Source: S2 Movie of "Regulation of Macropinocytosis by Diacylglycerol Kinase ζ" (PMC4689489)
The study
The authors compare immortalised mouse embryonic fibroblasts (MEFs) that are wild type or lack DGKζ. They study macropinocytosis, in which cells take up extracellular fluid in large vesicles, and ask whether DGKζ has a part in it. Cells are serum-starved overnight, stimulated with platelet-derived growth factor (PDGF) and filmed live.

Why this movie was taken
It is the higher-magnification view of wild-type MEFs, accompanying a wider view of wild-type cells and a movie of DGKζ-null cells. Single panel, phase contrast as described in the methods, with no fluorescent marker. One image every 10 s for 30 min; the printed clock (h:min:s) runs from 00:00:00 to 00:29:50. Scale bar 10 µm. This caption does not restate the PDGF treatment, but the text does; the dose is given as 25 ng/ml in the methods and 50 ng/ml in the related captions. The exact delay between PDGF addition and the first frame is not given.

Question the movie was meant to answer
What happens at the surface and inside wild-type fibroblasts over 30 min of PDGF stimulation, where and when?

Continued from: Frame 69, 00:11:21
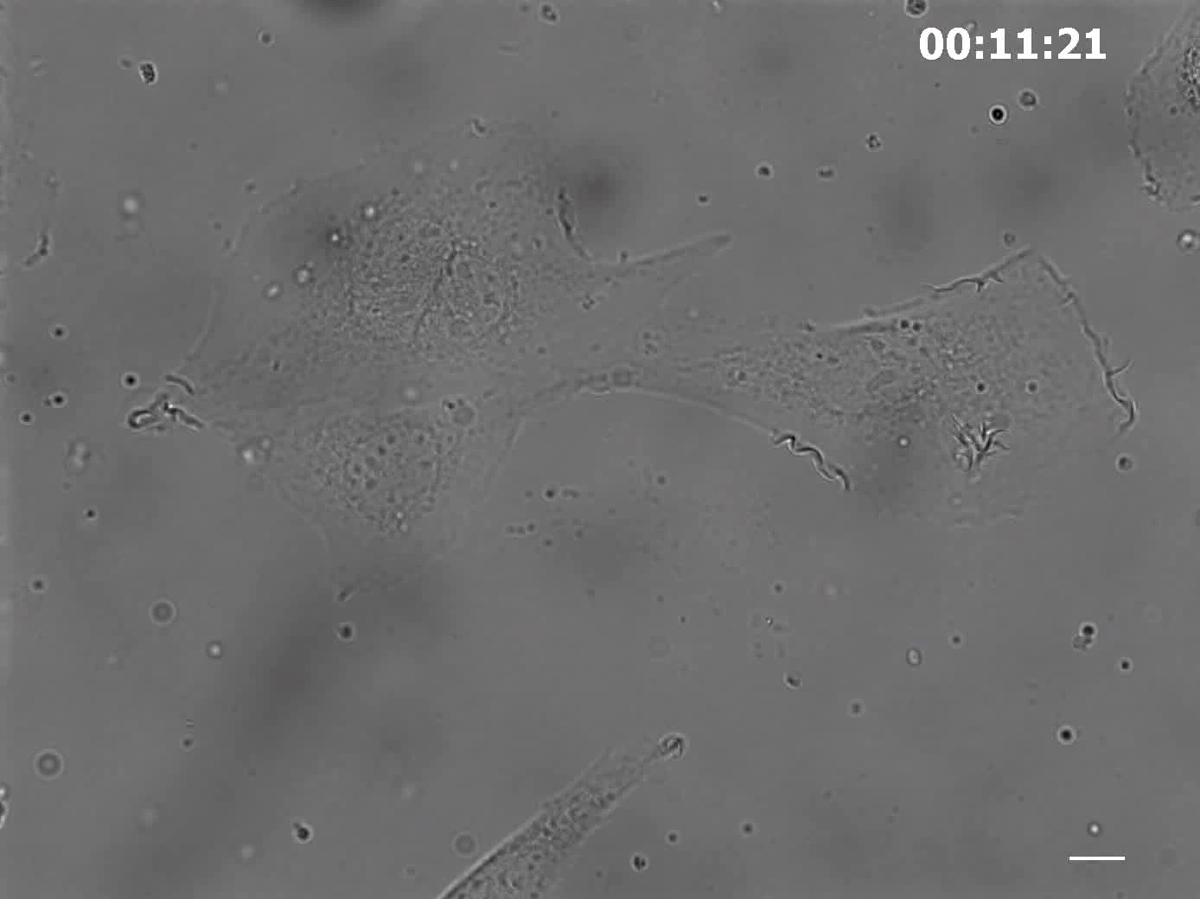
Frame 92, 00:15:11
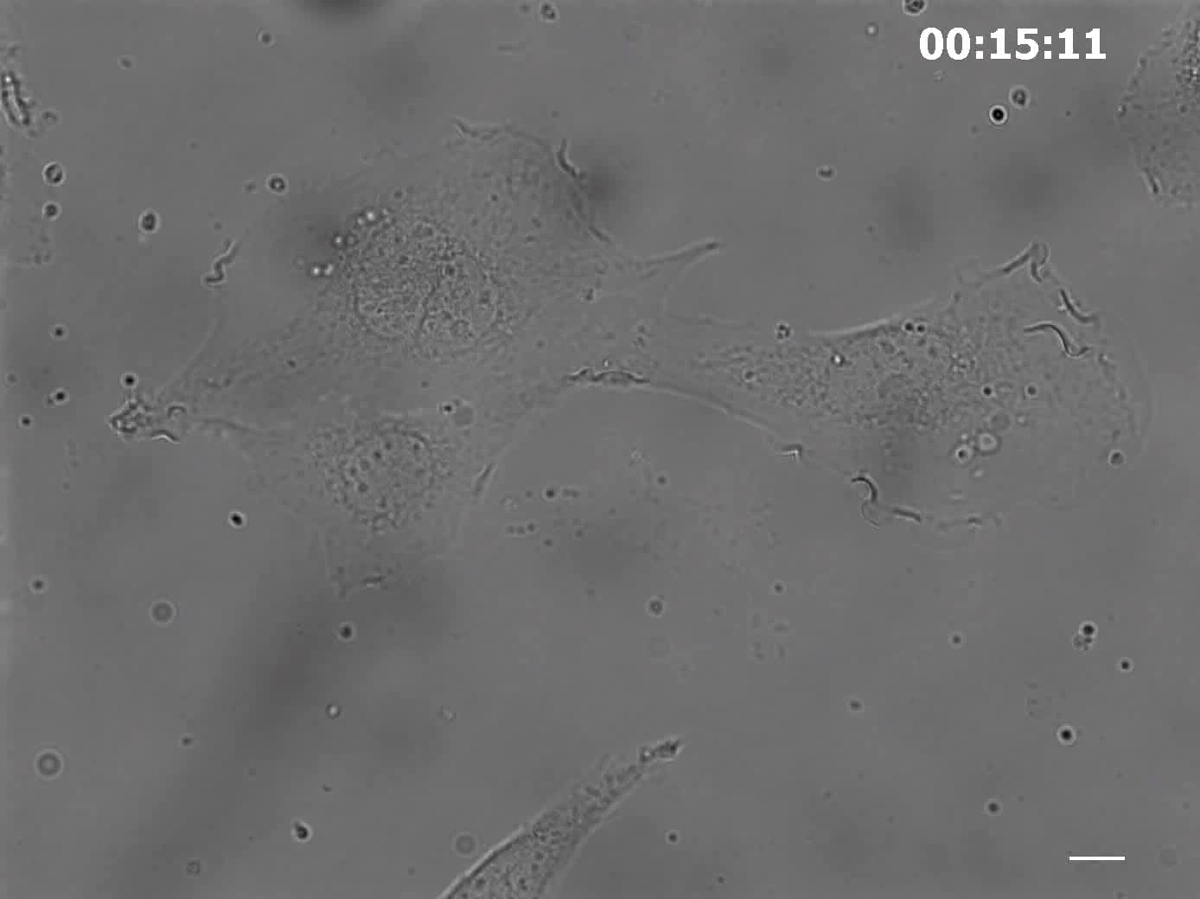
The polarised cell's dorsal ruffle now closes for good and leaves vesicles behind. The spiky tuft was not the end of that ruffle, because it reopens by 00:12:01 into a pleated ring with a lumen of about 5 µm. The walls then draw into an elongated slit by 00:13:21 and crumple by 00:13:51. By 00:14:31 the folds are gone, but smooth, bright, rounded bodies remain, the largest about 4 µm wide. They persist to 00:15:11, outlasting the crumpled membrane, so they are convincing macropinosomes. The flank-side large body and the small one below it lie where the earlier pale bodies lay, so some fluid was probably captured in the first closure and only the rest now. Actin probably disassembled once the rim fused, though phase contrast cannot prove sealing. These vesicles stay near the closure site.

The large neighbour's vesicles behave differently: the two from its ring travel a further 5-8 µm and stop side by side next to the nucleus by about 00:14:00, so delivery takes only about four minutes.

At the polarised cell's leading edge, the long ruffle splits and bends, and one segment moves inward while a thin lamella extends beyond it. Ruffling also spreads from the concave edge along the flank, suggesting that PDGF signalling still sustains local actin assembly.

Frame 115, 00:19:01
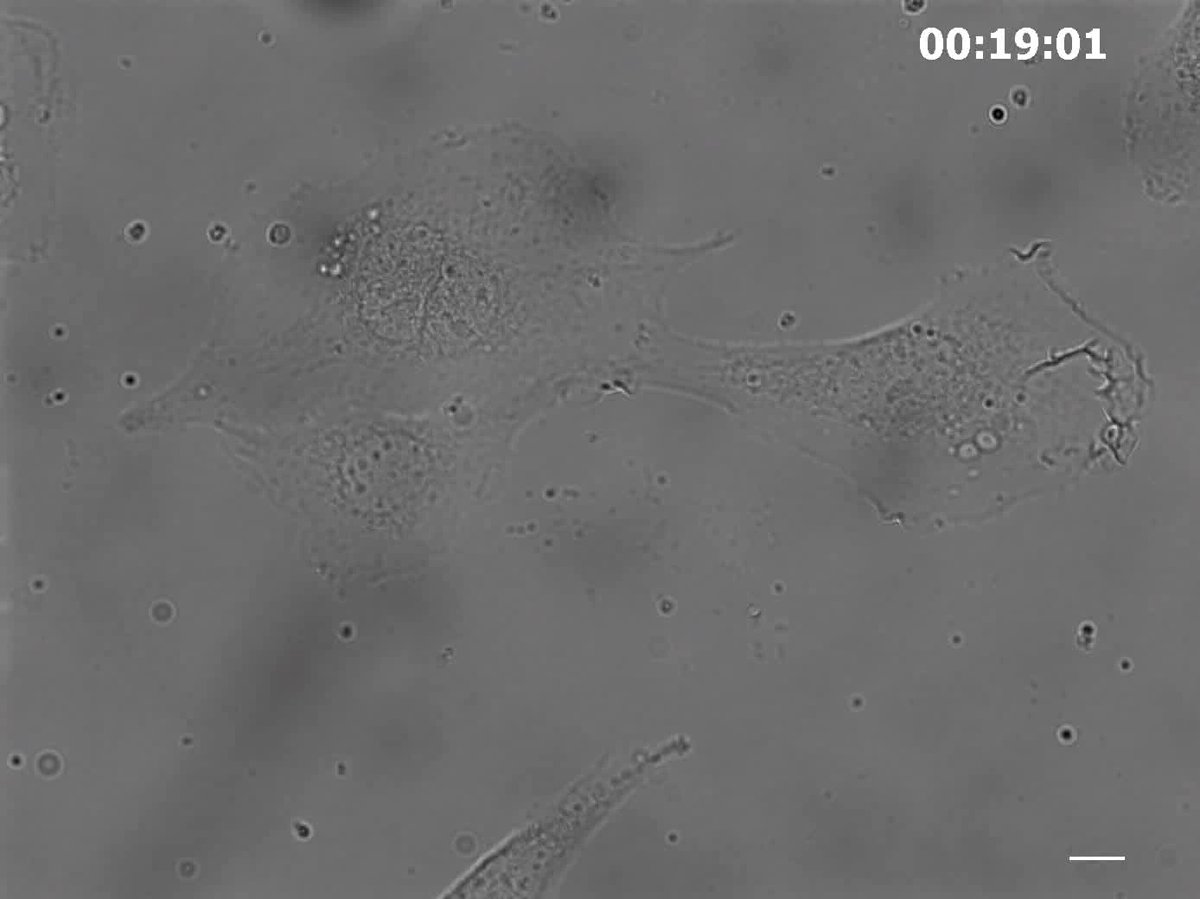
The polarised cell is engulfing a particle as it builds a second dorsal ruffle. A dark particle about 2 µm wide had settled beyond its front at about 00:01:32 and lain still until about 00:14:50. The advancing flank ruffle now catches it, drags it about 5 µm inward, and by 00:18:41 encloses it in a small loop of folds. The particle acts as a natural tracer: whatever holds it came from outside. Around it, the ruffle at the flank side breaks into pleats and moves inward, while a new arc rises from faint spots on the dorsal surface from about 00:18:01, well behind the leading ridge. Together they form an open ring facing the nucleus, so the second ruffle is partly built in place, not just pushed back from the edge.

The two largest bodies, about 4 µm wide, stay side by side and barely displaced, which strengthens their reading as macropinosomes; small bodies beside them also persist.

The large neighbour releases another vesicle, about 2 µm wide, from the folds at its far corner by about 00:16:01. It moves some 9 µm toward the cell body by 00:19:01, slowly and steadily. Microtubule motors or retrograde flow could carry it. The neighbour's marginal ruffles meanwhile fade, so its response is quietening.

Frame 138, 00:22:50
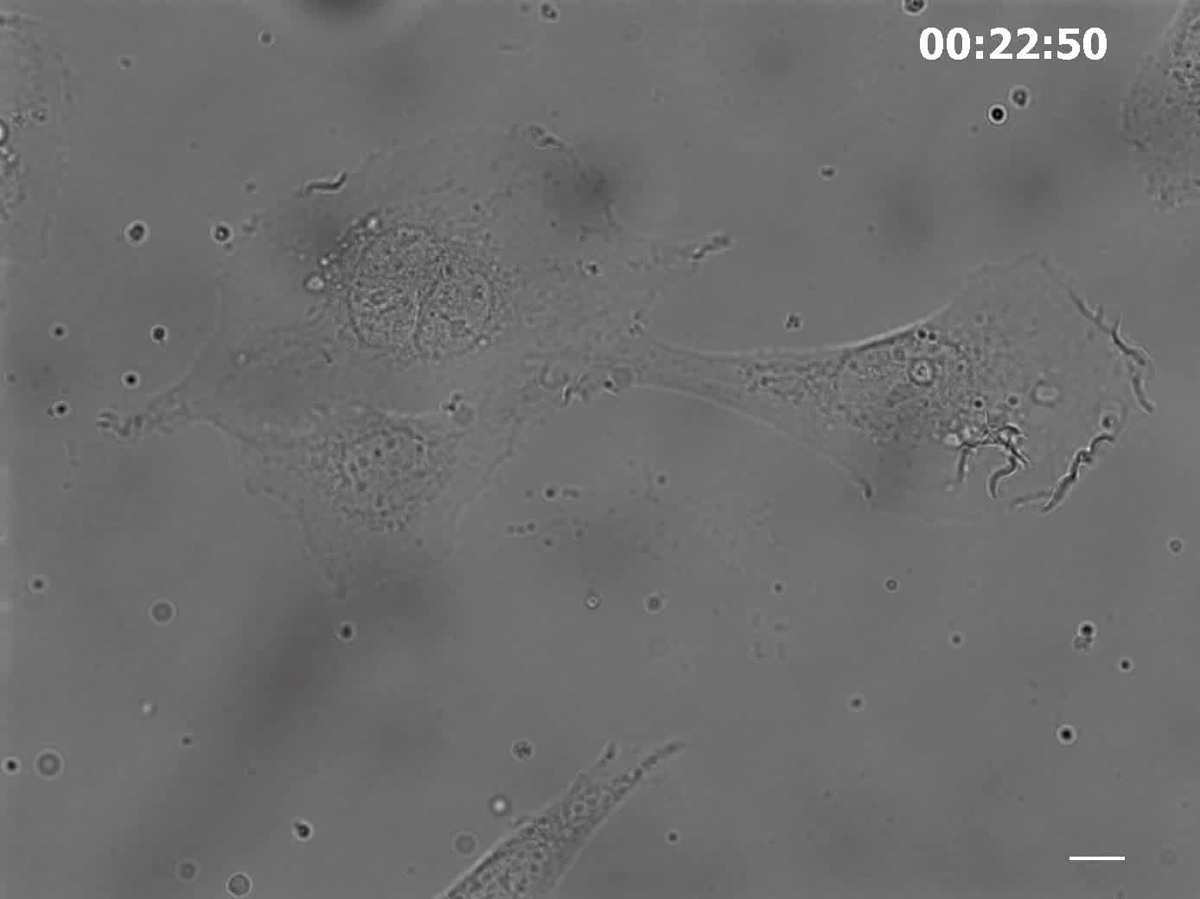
The polarised cell is running a second dorsal-ruffle cycle, which shows that it can still reorganise actin after apparently taking up fluid once. The arc nearly closes by 00:20:20 into a pleated ring about 20 by 14 µm, then splits into smaller loops and crumples within 40 s. Two products are left behind as the folds move on. From about 00:21:00 the engulfed particle sits clear of the folds inside a pale, rounded halo, probably a fluid-filled vesicle or a deep cup. By 00:22:30 a smooth oval body about 4 µm wide stands where the folds had passed, a likely macropinosome. The folds keep moving inward, 15-20 µm over the interval, and by 00:22:50 lie against the two earlier macropinosomes, which barely move, so they are probably a surface actin wave. The circle over the cell's interior is a particle drifting in the medium.

As the wave leaves, the front rebuilds ruffles from about 00:21:00, forming two long marginal ridges, consistent with alternation between edge and dorsal actin.

In the large neighbour, the far-corner vesicle travels another 10 µm toward the cell body. The two perinuclear vesicles from its ring give way to one larger body, about 3-4 µm wide, at about 00:21:40, most simply by fusion. Short ruffles return to its margins, so calling it quiet was premature.

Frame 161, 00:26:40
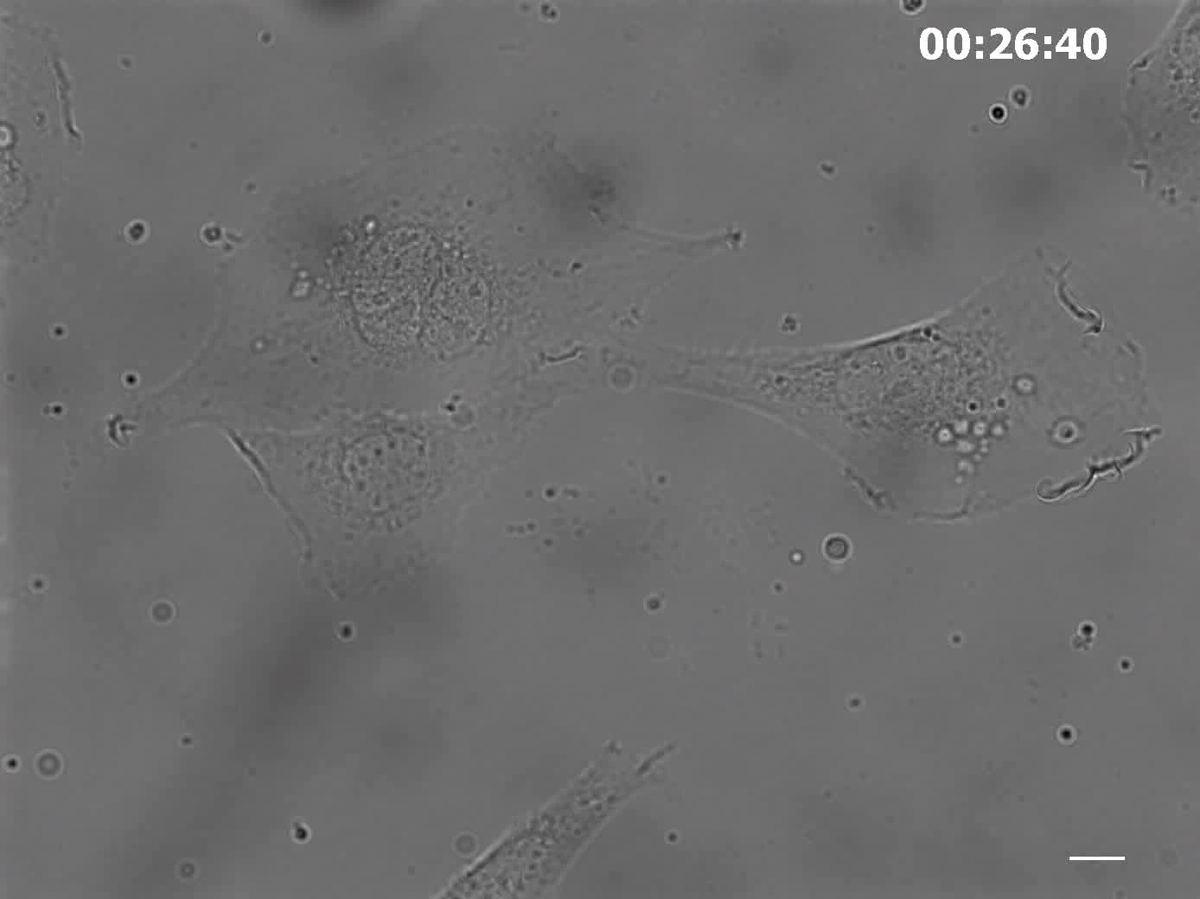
The polarised cell appears to complete a second round of macropinocytosis. Its dorsal folds bunch over the old macropinosomes by 00:23:30, then withdraw toward the flank edge, tighten into a narrow loop and are gone by about 00:26:00. So the wave was not simply travelling inward. The clearing folds expose about seven smooth, rounded vesicles, roughly 2-3 µm wide, where two large bodies lay before. Most are probably newly sealed, but fission of the older pair, or vesicles hidden until now, could contribute.

The engulfed particle ends about 7 µm from where it began the interval, mostly inward, and its halo sharpens into a clear, ringed vesicle about 4 µm wide. A foreign object moving through the cell inside its own compartment makes a sealed vesicle much more likely than an open cup. The oval body ahead of it moves about 4 µm the same way and rounds up.

Rac-driven actin assembly probably continues at the periphery. A small leading-edge loop forms and crumples by 00:25:20, then marginal ruffles rebuild along the front and flank. A neighbour also lifts a ridge of about 25 µm along its free margin, so late ruffling is not confined to one cell. The large neighbour's enlarged perinuclear vesicle drifts about 3 µm away from the nucleus, so vesicle movement is not always inward.

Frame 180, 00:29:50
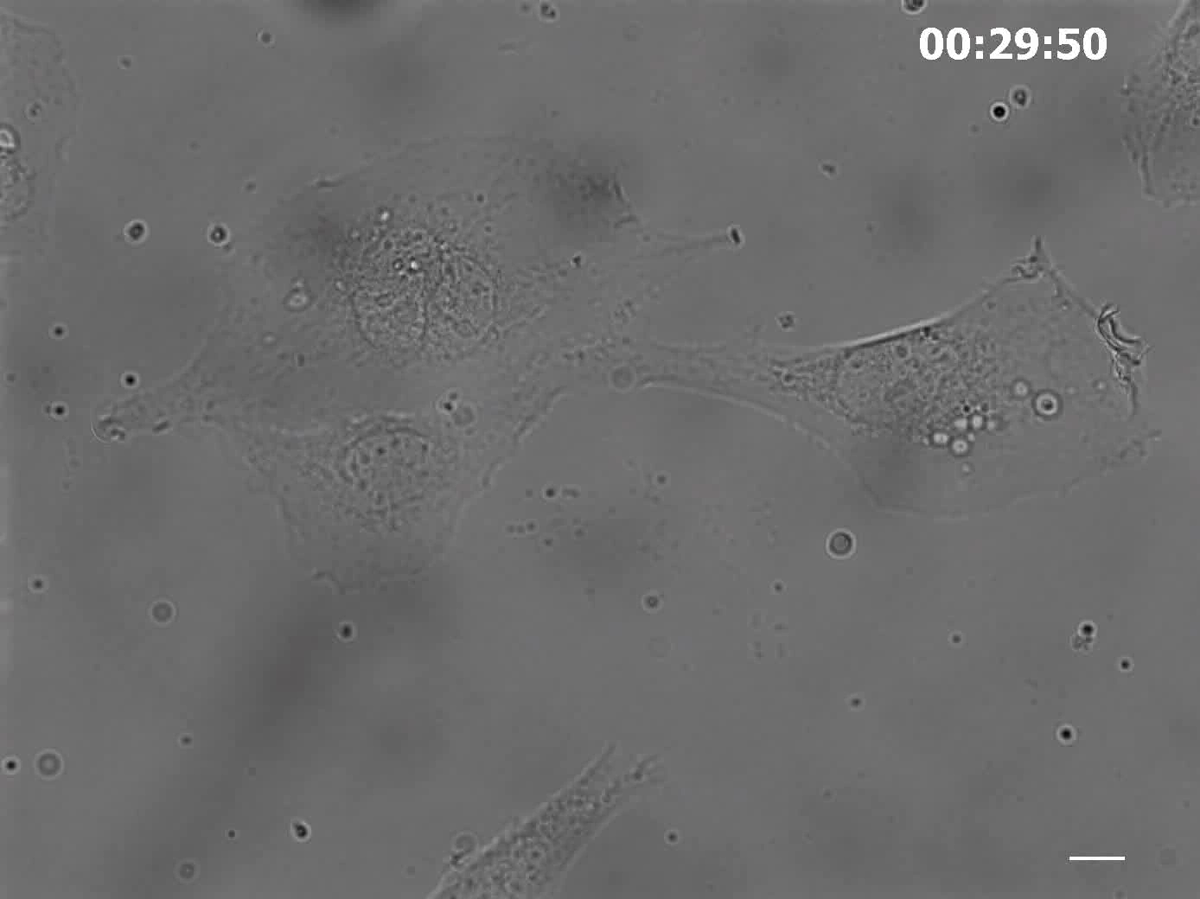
The polarised cell is moving and consolidating its apparent macropinosomes while its front keeps ruffling. The vesicle holding the engulfed particle travels another 6 µm or so toward the nucleus without obvious shrinkage, ending beside the smaller rounded body that preceded it, which now barely moves, so transport differs between vesicles. In the cluster, two touching bodies on the flank side become one larger body by 00:29:10, and fewer vesicles remain distinct. Fusion is likely, though overlap or a focus change could look similar.

At the front, the separate ridges link by 00:28:20 into a nearly continuous ruffle about 40 µm long as the flank folds flatten. It then buckles, and by 00:29:50 its middle has crumpled into small loops, with no visible sealing. The neighbour's long ridge fades by 00:27:40, and shorter ruffles come and go along its other margins.

Local actin assembly therefore continues at 30 min. These wild-type cells show repeated ruffling and probable macropinosome formation, but only comparison with null cells can assign a role to DGKζ.

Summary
In fibroblasts, PDGF receptors activate PI3-kinase and Rac, which drive branched actin to raise membrane ruffles. Ruffles that close can seal fluid into macropinosomes. Here ruffles are present at 00:00:00 and change shape within seconds. A small ruffle at the polarised cell's front corner crumples first and leaves a 2-3 µm vesicle by 00:02:51, which disappears abruptly at about 00:06:20.

From about 00:02:11 the polarised cell gathers its folds into a dorsal ruffle, which becomes a ring by 00:04:41, constricts, reopens and finally crumples by 00:13:51. Pale bodies appear beside it from about 00:07:11, and smooth vesicles up to 4 µm wide are clear by 00:14:31. A second ring nearly closes by 00:20:20 and leaves an oval body; its folds clear by 00:26:00, exposing about seven vesicles. During this cycle the cell also engulfs a dark particle and carries it inward to 00:29:50.

The large neighbour's first ruffle sheds two vesicles as it retracts (by about 00:05:01 and 00:06:51), and its ring, gone by about 00:10:50, leaves two more that reach the nucleus by about 00:14:00. Its corner folds release another, which moves about 18 µm by 00:22:50. Ruffling at the edges continues to the end. Cells therefore repeat ruffling locally, and many, but not all, closures yield visible vesicles.

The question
The movie answers most of the descriptive question. Margins and dorsal surfaces fold from the start; dorsal rings occur mainly at 00:03-00:14 and 00:20-00:26, and edge ruffles are still active at 00:29:50. Inside, the first vesicle candidate appears at about 00:02:31, inward movement is measurable from about 00:05:30, and vesicles accumulate thereafter. These are probably macropinosomes, since they appear where folds closed and outlast them; the engulfed particle directly marks one compartment as derived from outside.

Phase contrast cannot show sealing or fluid content, and this movie has no unstimulated period. The wider wild-type movie supports the sequence: several cells hold dorsal rings from about two minutes, which shrink as bright vesicles appear. Sampled views of the DGKζ-null movie show no clear rings, but no counts were made, so DGKζ's role is not settled here.

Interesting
1. The polarised cell seems to alternate between dorsal and edge ruffling (edge around 00:11:21, dorsal around 00:20:20, edge again by 00:22:50). Dorsal and edge actin may compete for Rac activators or Arp2/3. Repeated dorsal ruffles in the same cell are known in fibroblasts (PMC4289068). Confidence is low to moderate, because both sometimes coexist. A Rac biosensor with labelled actin, analysed across many cells, would test it.

2. The "ringed" vesicle contains a particle that lay outside the cell from 00:01:32 to about 00:14:50, was caught by a ruffle, and then moved about 13 µm inward in a 4 µm compartment. Fluid uptake and particle capture may share the same ruffles. Confidence is high for the particle's path, moderate for sealing. Fluorescent beads plus dextran, with a pulse of membrane-impermeant quencher, would test whether the compartment is closed and fluid-filled.

3. Closure and vesicle fate vary. The tail ring vanishes without a bright vesicle, while the neighbour's 16 µm ring yields two. One early vesicle is lost within about 20 s, several travel to the nucleus, and others stay and appear to merge, at about 00:21:40 in the neighbour and 00:29:10 in the polarised cell. Sealing may be a separate step; in macrophages, PI3-kinase inhibition blocks it while ruffling continues (PMC8355319). Confidence is high for movement, moderate for fusion, low for the cause of the loss. Dextran with a PI(3,4,5)P3 reporter in 3D, and Rab5/Rab7 markers, would separate failed sealing, recycling and maturation.

